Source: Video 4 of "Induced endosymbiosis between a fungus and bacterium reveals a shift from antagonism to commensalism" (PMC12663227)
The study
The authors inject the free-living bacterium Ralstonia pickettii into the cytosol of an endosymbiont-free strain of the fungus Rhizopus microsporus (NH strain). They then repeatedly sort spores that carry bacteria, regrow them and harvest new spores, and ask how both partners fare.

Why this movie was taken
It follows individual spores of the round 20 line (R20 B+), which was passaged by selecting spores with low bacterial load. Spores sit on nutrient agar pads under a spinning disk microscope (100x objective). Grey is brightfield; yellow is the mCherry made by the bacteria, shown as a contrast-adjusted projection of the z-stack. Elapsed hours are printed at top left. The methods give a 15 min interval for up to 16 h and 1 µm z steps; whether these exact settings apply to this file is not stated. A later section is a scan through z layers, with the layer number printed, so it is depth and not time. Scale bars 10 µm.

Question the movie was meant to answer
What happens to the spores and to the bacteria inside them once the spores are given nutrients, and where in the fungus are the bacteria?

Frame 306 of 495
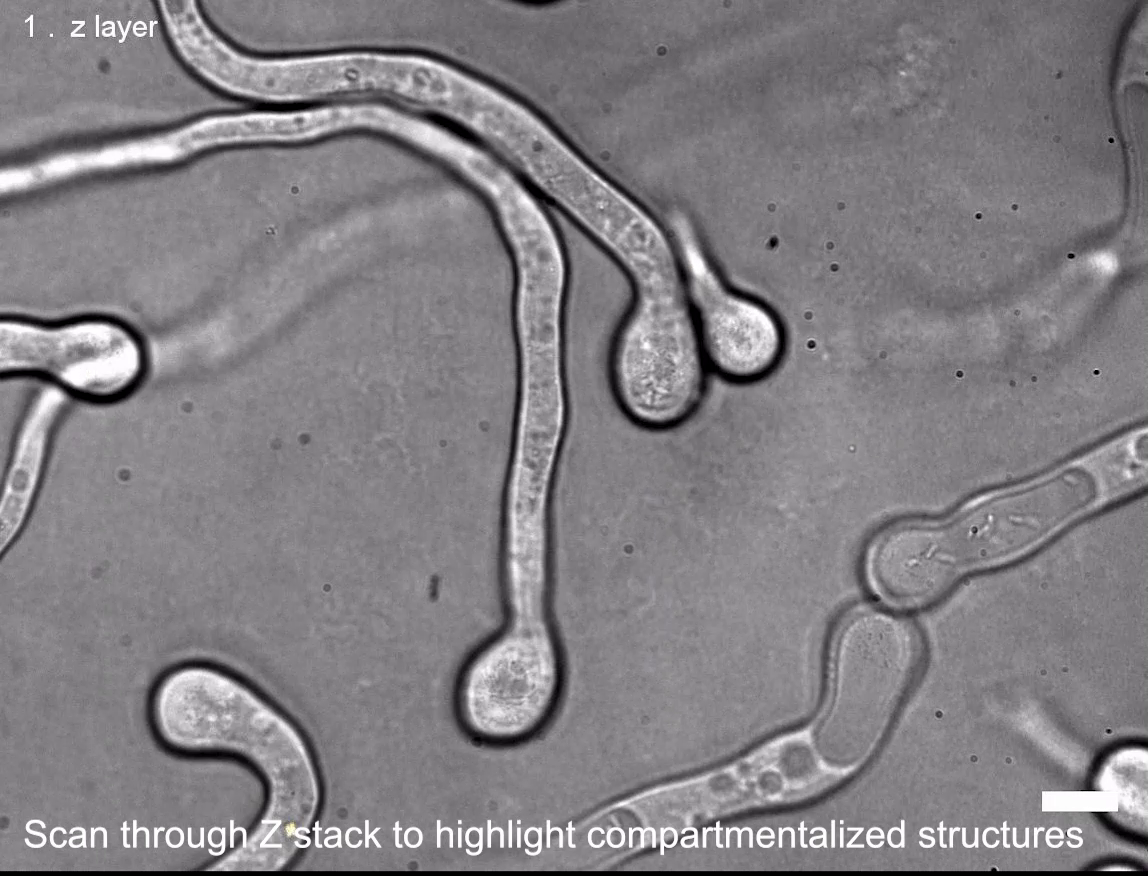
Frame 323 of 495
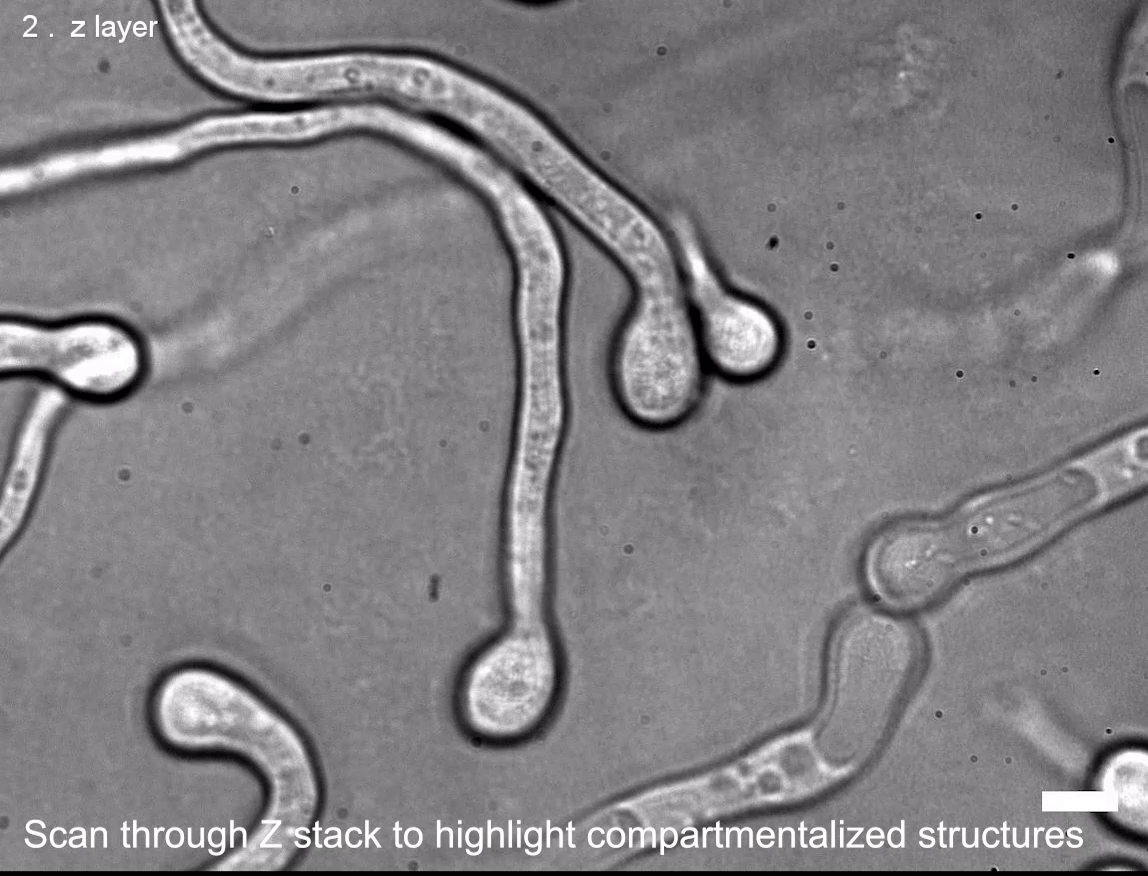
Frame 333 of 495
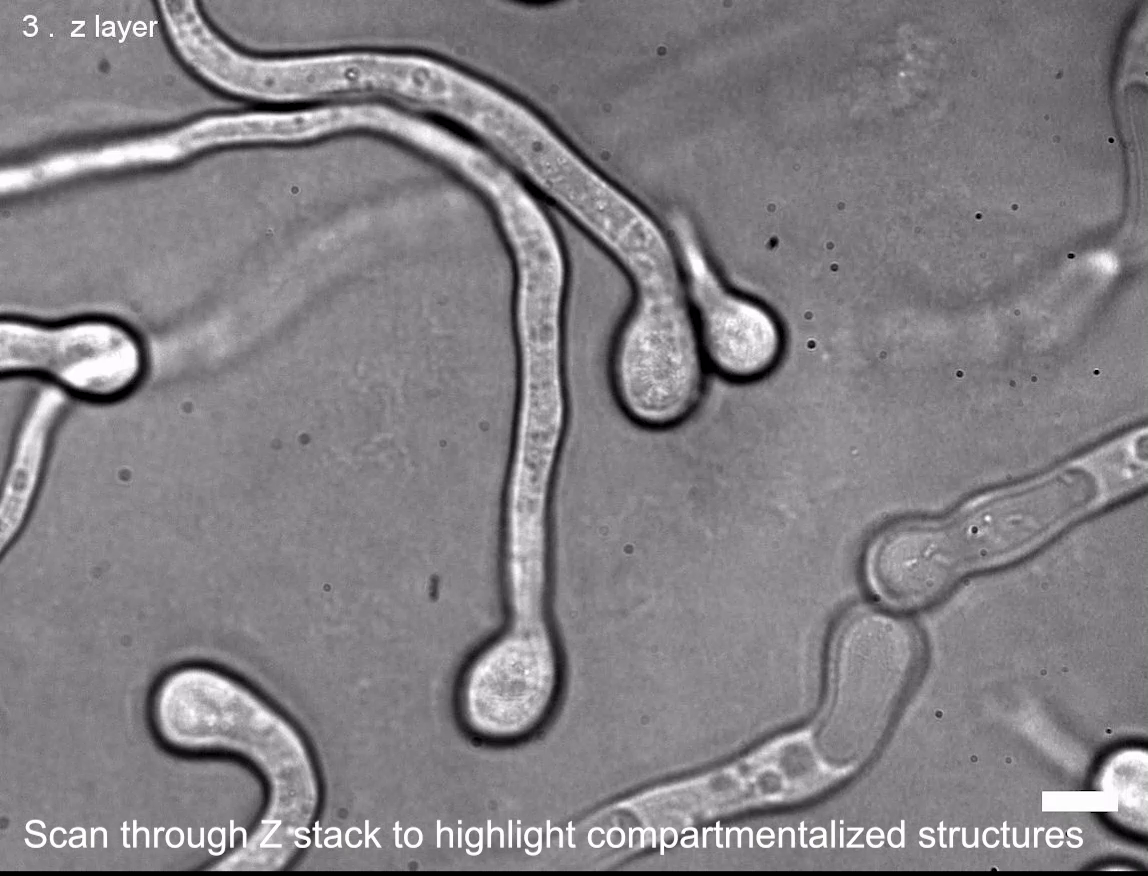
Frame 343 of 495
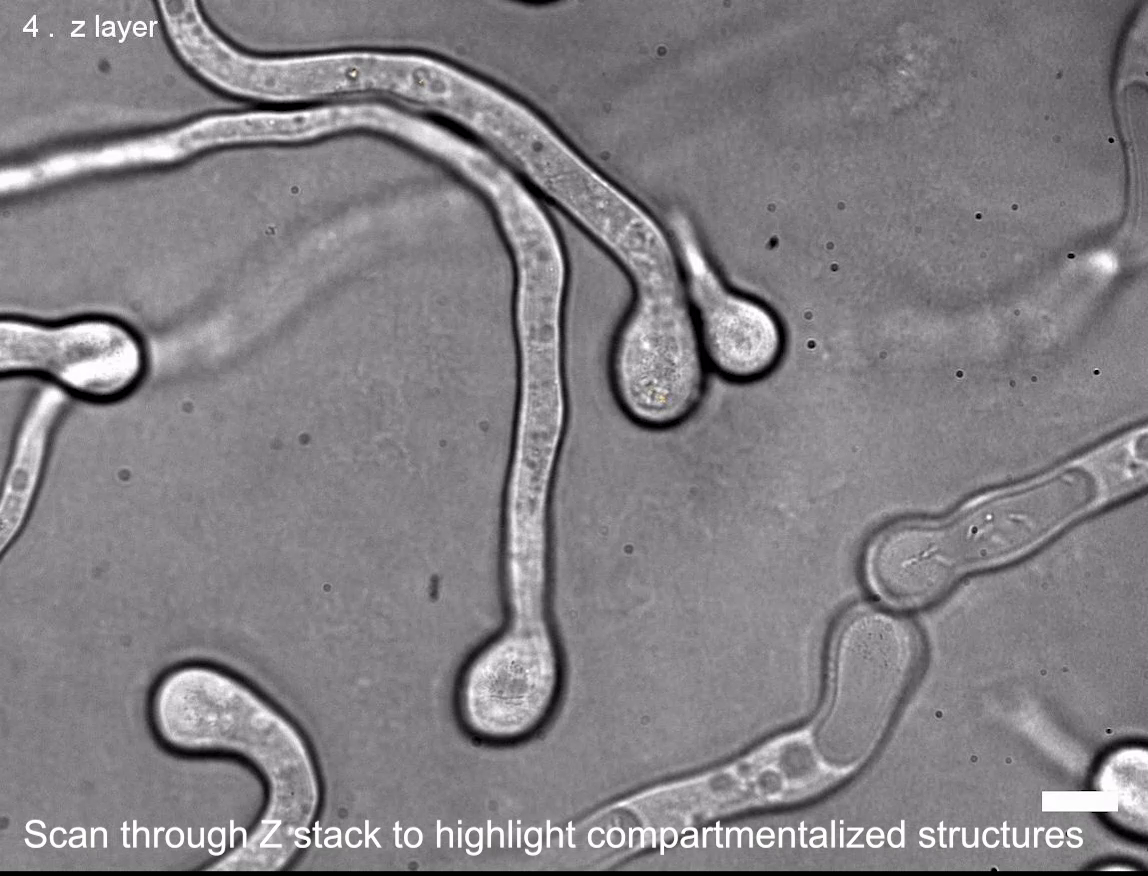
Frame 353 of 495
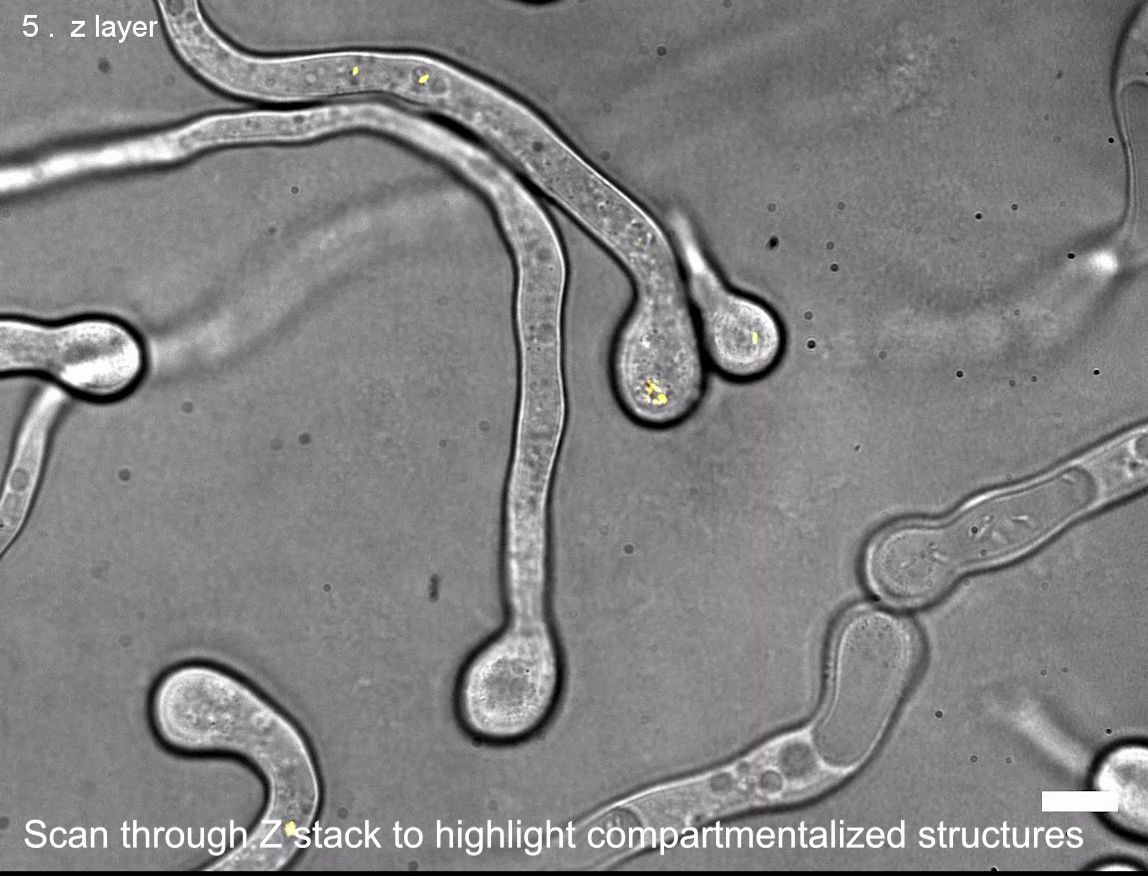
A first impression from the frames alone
The last time-lapse image resembles one scan layer, so the mCherry decline may be partly a sampling effect. Seen: the mCherry pattern at 14.75 h matches layer 8 closely, down to the cluster and wall-side rod in the smaller central partner. Bodies clear in other layers are missing from it: the partner's layer 5 rod, the two layer 5 bodies in the central hypha, and the two layer 11 to 12 bodies in the bent germling. A full projection of this stack should contain them all. Apparent load also jumps earlier: the central spore shows a large mass at 4.75 h, two small blobs at 5.5 h and a large mass at 6.25 h. Inference: the overlay may come from one plane or few planes, or from differently thresholded data. Bacteria leaving that plane as germlings grow in depth would then count as loss. This weakens the earlier area estimates and the reading of a steep fall after 9 h, although rods that visibly lost mCherry in the upper right-hand germling remain real evidence.

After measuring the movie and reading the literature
A bacteria overlay shows one focal slice
At one checkable time point, 14.75 h, a movie described as a full-depth projection shows a single focal slice with about half of the stack's bacterial signal; the whole stack is still dimmer than the movie was hours earlier, but the loss is clear in only some germlings.

Can this movie be used to judge the fate of bacteria in germinating spores? Its yellow overlay is described as a projection through depth, so no bacterium within the imaged depth should be missing.

At 14.75 h, the only one of 61 time points with a depth scan, that is not so. The image is layer 8 of its own stack: brightfield r 0.993, mCherry r 0.994, differences no larger than compression noise. Layer 8 alone fits better than any range of layers (IoU 0.93; full stack 0.53). Six bodies from other layers are missing, and 54% of the stack's area is shown. The reader's observation is right, except that 15.00 h is the last time point.

Whether other frames are slices is inference; raw stacks are needed. One-frame drops of at least twofold with recovery occur six times, but in only 3 of 6 regions. The clearest is the central spore, 2,598 to 648 to 2,366 px in half an hour. Moving bacteria or a change of export could contribute.

The reader's doubt about the decline is partly justified. A slice hides about half the signal and adds scatter. Against the full late stack, 2 of 6 regions (hypha, bent germling) show little or no loss. The left and central spores fall 2.0 and 1.6 fold, and the partner and upper right-hand germling fall strongly. For the field, all 12 frames at 6-8.75 h exceed the full late stack, by 2.3-3.1 fold. Focus drifted between 6 and 9 h but was steady while area fell from 7,378 to 840 px. Bleaching, contrast and export from the field are unmeasured; yellow level does drift down. Some scan signal lies under the caption, including layer 1, so bracketing is incomplete there.

In one germling, the upper right-hand one, rods remain visible while mCherry goes, and no layer at 14.75 h has any. The cause is unknown. General clearance is unlikely: related mycelium stays heavily colonized, and most unstarved R20 germlings retain bacteria.

Video 1 also omits scan layers full of probe bacteria, but its two channels come from different layers, so the fault is not the same.

The paper measures load from sum projections, so its stated quantification should be unaffected, and it plots nothing for 9-15 h. The group's earlier paper declares single z-sections in its legends. What remains is a legend and display fault at one proven time point, useful to anyone measuring this movie.

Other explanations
1. Full projection at another contrast: excluded at 14.75 h, since missing bodies are bright in their own layers and layer 8 matches at the same level. Under 2%.
2. Scan from another time: excluded. Under 1%.
3. Two- or three-layer projection at 14.75 h: IoU 0.82 or less against 0.93. About 2%.
4. Other frames are true projections: not excluded. About 20%.
5. The fall is all sampling or focus drift: for the whole field about 8%. The dust-matched layer is about 15 early (weak, r 0.45), moves between 6 and 9 h, and stays at 8-9 during the fall. For bent germling and hypha this rival stands.
6. Bacteria carried out of the field: likely contributes; cannot be measured. It does not explain rods that stay visible without mCherry.
7. Bleaching or changing contrast: not measurable. The 90th-percentile yellow level in the masks drifts down from about 149 to 106, which favours some dimming. A left-spore body is still saturated at 14.75 h, so uniform bleaching alone fits poorly.
8. General loss of bacteria in this line: not supported; related line R19r keeps many bacteria in mature mycelium, and most R20 germlings retain bacteria without starvation.

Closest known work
Nearest: PMC11560845 (opened, passages), the group's earlier implantation study. Its video legends declare fluorescence as 2D projection 'or a single contrast-adjusted z-section', so single-slice display is a known practice; new here is only that this movie's legend does not declare it, shown at one time point. That paper also reports E. coli-filled septate compartments becoming inactive or bursting, similar to a failing compartment, with a different bacterium; I saw no report there of rods losing fluorescence in place, but read passages only. PMC12663227 (source, opened): same movie, says projection. PMC9119453 (search result, not opened): methods for 2D projection of thick samples. That one plane undersamples a thick cell is established knowledge.

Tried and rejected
Early dust matching: weak and flat (r about 0.45), so the plane before 6 h is uncertain. Step noise in Video 3 spores (log SD 0.009-0.27, mostly under 0.06) against Video 4 (0.11-0.36): ranges overlap and Video 3 spores are densely packed, so not proof. My first draft compared each germling's peak with the late stack, which overstated loss; replaced by means. It also said the outer layers are empty; layer 1 holds 60 px under the caption, so bracketing is incomplete for the bent germling's hypha. First Video 1 comparison preceded a view shift, replaced by checks. A check returned nothing and was repeated.

